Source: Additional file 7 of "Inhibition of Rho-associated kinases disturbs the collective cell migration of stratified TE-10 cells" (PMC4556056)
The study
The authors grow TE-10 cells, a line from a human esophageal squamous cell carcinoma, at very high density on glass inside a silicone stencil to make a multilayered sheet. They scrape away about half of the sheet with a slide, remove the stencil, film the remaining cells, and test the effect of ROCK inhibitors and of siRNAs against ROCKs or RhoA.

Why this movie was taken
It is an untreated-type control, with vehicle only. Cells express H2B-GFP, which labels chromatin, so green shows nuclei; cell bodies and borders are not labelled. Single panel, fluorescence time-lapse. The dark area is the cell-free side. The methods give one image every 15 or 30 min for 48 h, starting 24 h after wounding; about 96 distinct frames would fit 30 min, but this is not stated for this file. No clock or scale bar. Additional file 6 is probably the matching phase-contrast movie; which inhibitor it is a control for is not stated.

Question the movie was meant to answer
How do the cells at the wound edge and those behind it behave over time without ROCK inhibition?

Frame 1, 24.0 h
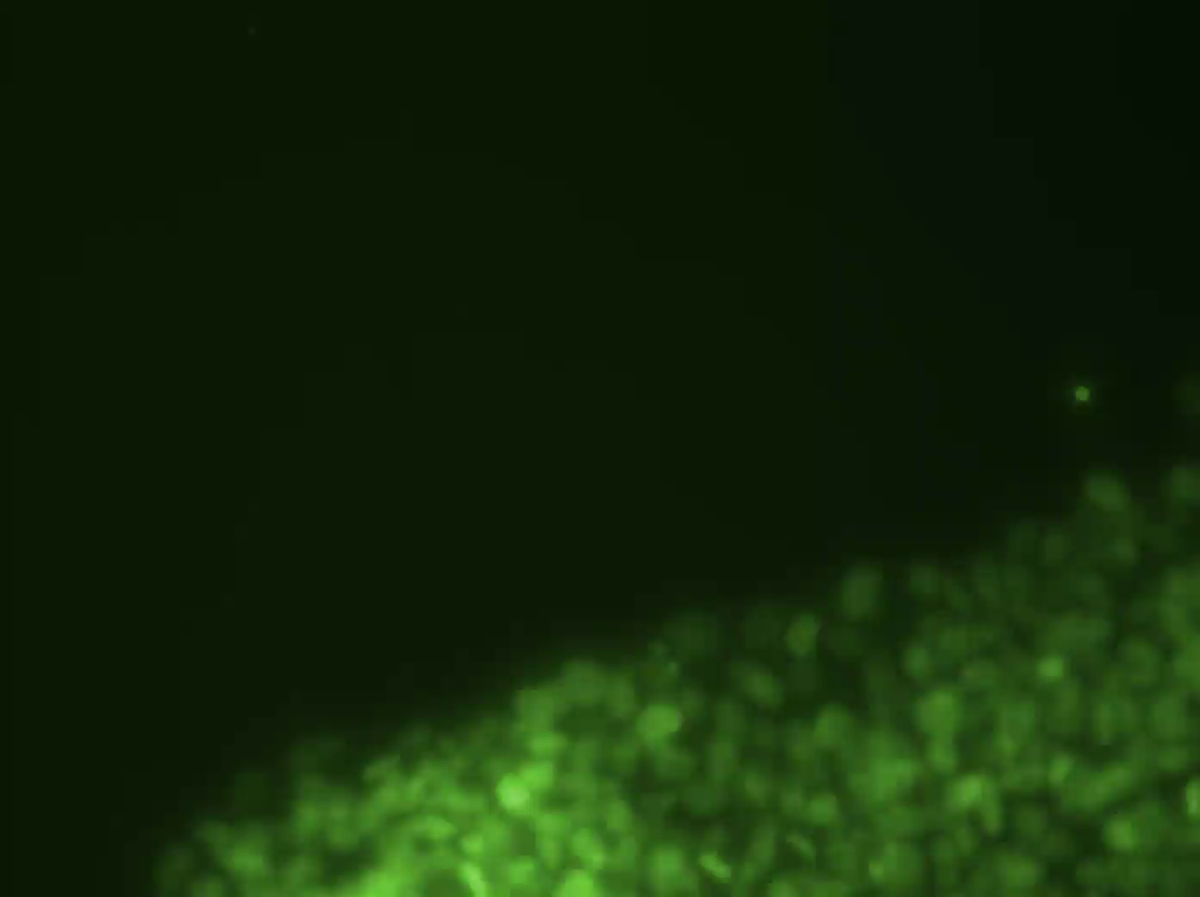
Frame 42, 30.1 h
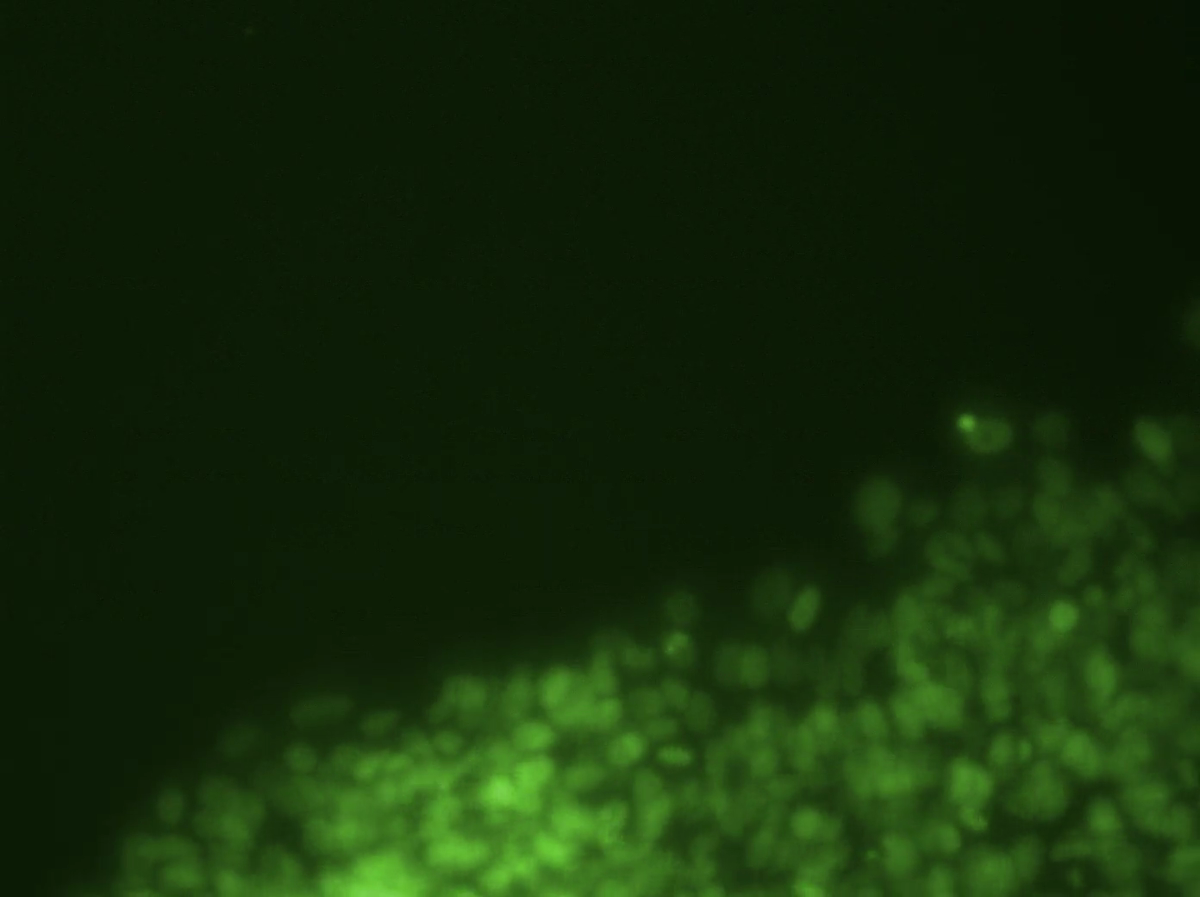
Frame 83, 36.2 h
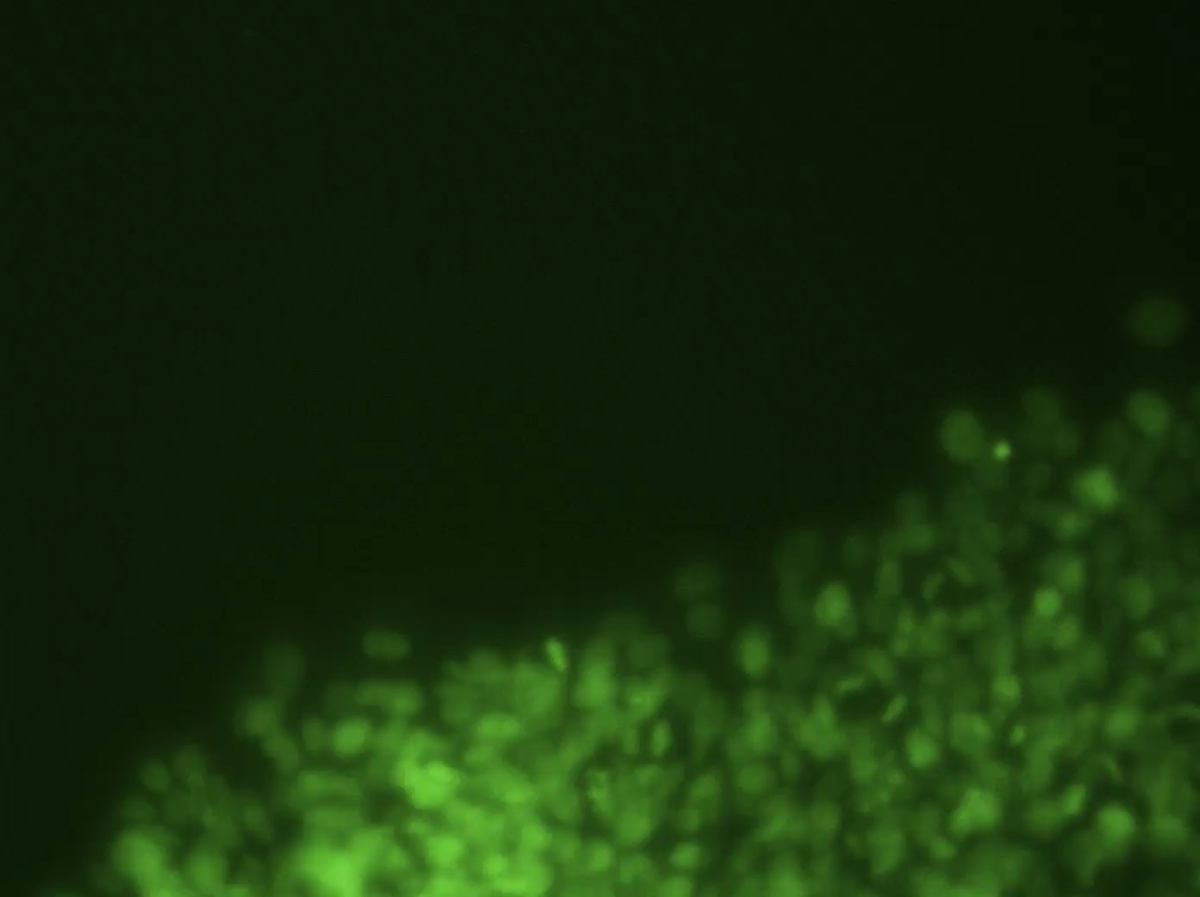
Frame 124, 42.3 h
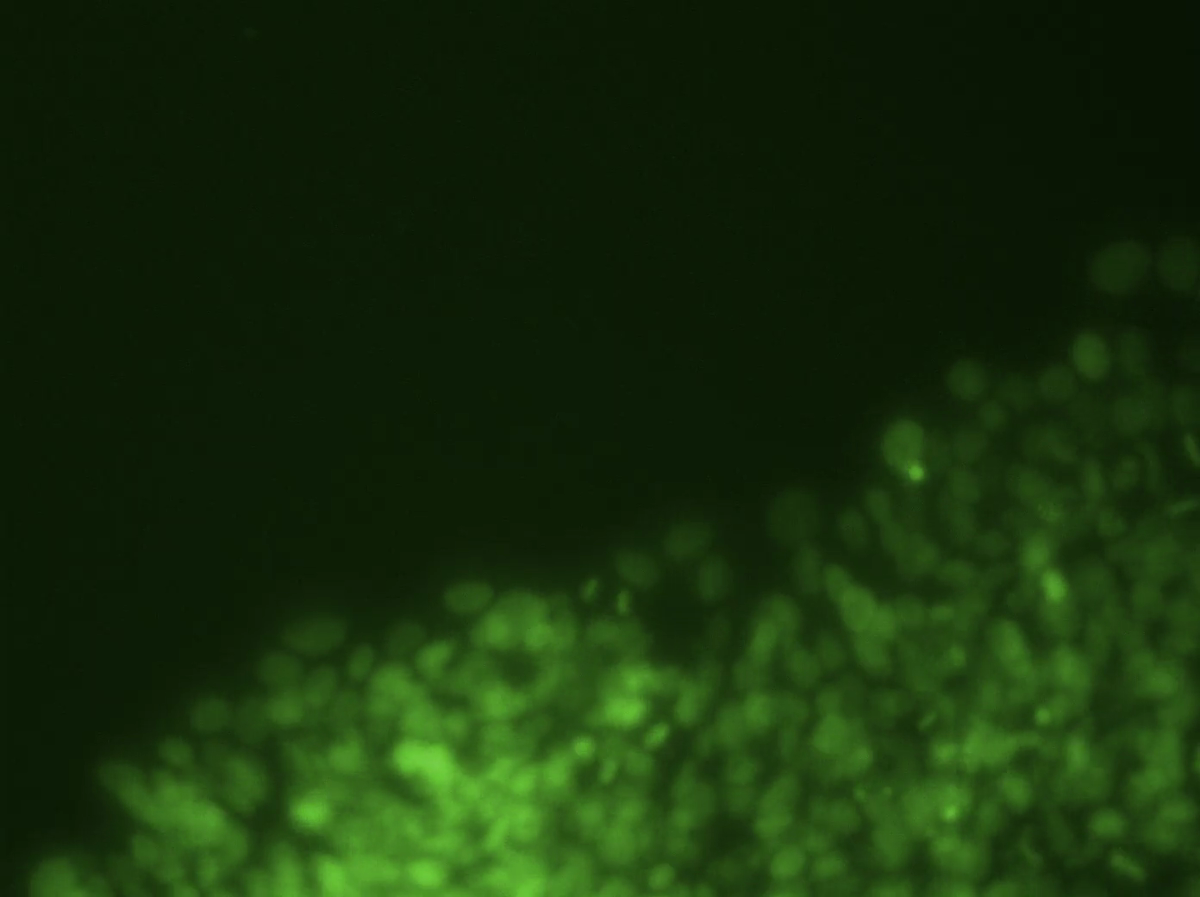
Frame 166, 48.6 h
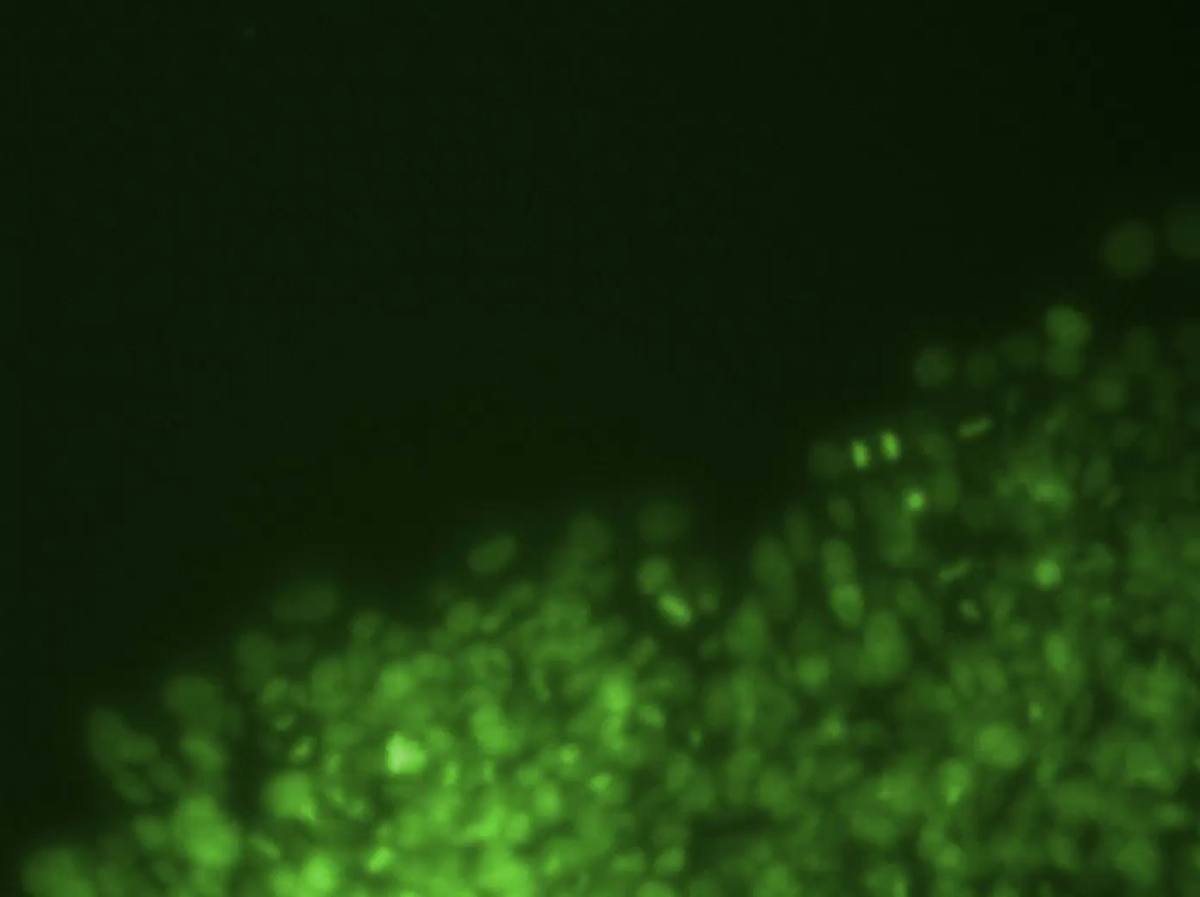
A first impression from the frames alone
A single cell stays condensed and unsplit for about 26 h, then disappears without a visible anaphase. The notes follow this plate from 25 h to 51.1 h. It turns but never splits, while plates elsewhere become paired bars within about an hour. Prolonged checkpoint arrest is known mainly with spindle poisons, and cells then usually die or slip out of mitosis. About a day of arrest in vehicle only is unusual. It could be a true arrest, a pyknotic dead nucleus turning passively, or successive mitoses in one crowded place read as one cell. If it is an arrest, the crowded stack may be hindering spindle completion.

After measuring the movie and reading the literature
One plate-like nucleus stays condensed for a day
In an undrugged, crowded sheet of esophageal cancer cells, one cell's DNA stayed packed in a plate like that of a dividing cell for about 26 hours, turning over repeatedly without being seen to split, but the film cannot show whether that cell was alive and arrested or already dead.

The first reader saw one chromatin plate near the dense part of a TE-10 sheet stay condensed for about 26 h. Whether the cell was alive cannot be tested here: there is no viability, cyclin B or spindle marker, and the phase film is too poor inside the stack. What can be tested holds. After removing repeats, 96 images remain, about half an hour apart. In 52 of 52 images from 25.0 to 51.1 h the same body is found, never moving more than 11.4 px, with no other blob within 26 px. It is a bar that repeatedly turns into a disc and back. While it stands clear of neighbours its fluorescence varies by 12%, as expected of a turning plate. It is as thick as plates elsewhere in the film and thinner than neighbouring nuclei, and sits in a nucleus-free halo.

Some measurements cut the other way. A dead-looking body in another control film has similar size and brightness. The target is no brighter than interphase neighbours and dimmer than a plate that divided. Its tumbling could be passive.

Two details of the first account change. Another plate in this film held about 5.5 h before visibly splitting, so slow metaphases occur. And the body is not seen to vanish: it becomes hidden beside a brighter nucleus, and a similar bar lasts to about 58.7 h before looking fragmented. Whether it is the same body is unknown.

I judge a live metaphase arrest about 55% likely and a dead or engulfed cell about 35%. Successive mitoses are excluded at this sampling. Crowding as the cause is untested; many cells in the same stack divide. None of 4 other H2B films gave a clear second case, but only the 12 longest tracks were viewed and some stayed unclassified.

The paper counts divisions (Fig 6a); the passages read give no mitotic duration, and Fig 2 shows end points only. Fig 1, Figs 3-5 and the supplementary images were not opened. The nearest work infers G2/M arrest of at least 24 h in fixed, confined spheroids, and plate rotation is known in spheroids. What remains is one filmed body, n = 1, of a known kind, needing a cyclin B or tubulin reporter to prove.

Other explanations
1. Dead condensed nucleus turning passively, including a cell engulfed by a neighbour (entosis) or one that died in metaphase: about 35%. For: round compartment, free tumbling, no division, bright neighbour pressed against it; a probably dead body in file 5 has similar median size and intensity. Against: that body is irregular and breaks up, whereas the target keeps a regular plate shape for a day.
2. Successive mitoses at one place: under 5%. No paired bars, no missing image, nearest other blob at least 26 px away. Weakest stretch: f145-f159, where it touches a bright body.
3. Small flat interphase nucleus rotating: about 5%. Against: halo; thinner than 342 neighbour measurements (median 16.1 against 24.2 px).
4. Focus, compression or repeated-frame artefact: under 2%; repeats were removed.

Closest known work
PMC3848935 (opened in passages), nearest: mechanically confined tumour spheroids contain pH3-positive, EdU-negative cells, in G2 or M for at least 24 h, with normal rounding and impaired bipolar spindle assembly. Same: undrugged, crowded multilayer, about a day. Differs: fixed sections, G2 and M not separated, no single-cell history. Left as new: one filmed body keeping a plate shape for 26 h, if it is alive.
PMC5438690 (opened in passages): metaphase plates rotate in live HeLa spheroids. Differs: anaphase follows within about an hour and cytokinesis fails.
PMC7370216 (opened in passages): CDC20 loss in keratinocytes gives sustained metaphase arrest and apoptosis. Differs: genetic block.
PMC5505699 (opened in passages): mitotic cells engulfed by neighbours, also in untreated cancer lines; basis for the entosis rival.
PMC7063569, PMC3382600, PMC1762334 (search results only): confinement alters mitosis; metaphase block after PIASgamma depletion.

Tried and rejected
Successive mitoses: rejected by tracking every distinct image. Decondensation at disc views: not supported while isolated, CV 0.12; before f32 and after f131 contamination prevents the test. Repeated frames: removed. Phase film as proof of life: inconclusive. Size as a test of dead versus mitotic: fails, the dead-looking body in file 5 is similar. The first detector run returned no output and was rerun at half resolution. The detector finds a plate that visibly divides but split the target into two tracks (index 3-13 and 30-70) and also picks up elongated interphase nuclei, so its histogram is not a mitotic-duration distribution. Dense-versus-sparse comparison: not done.

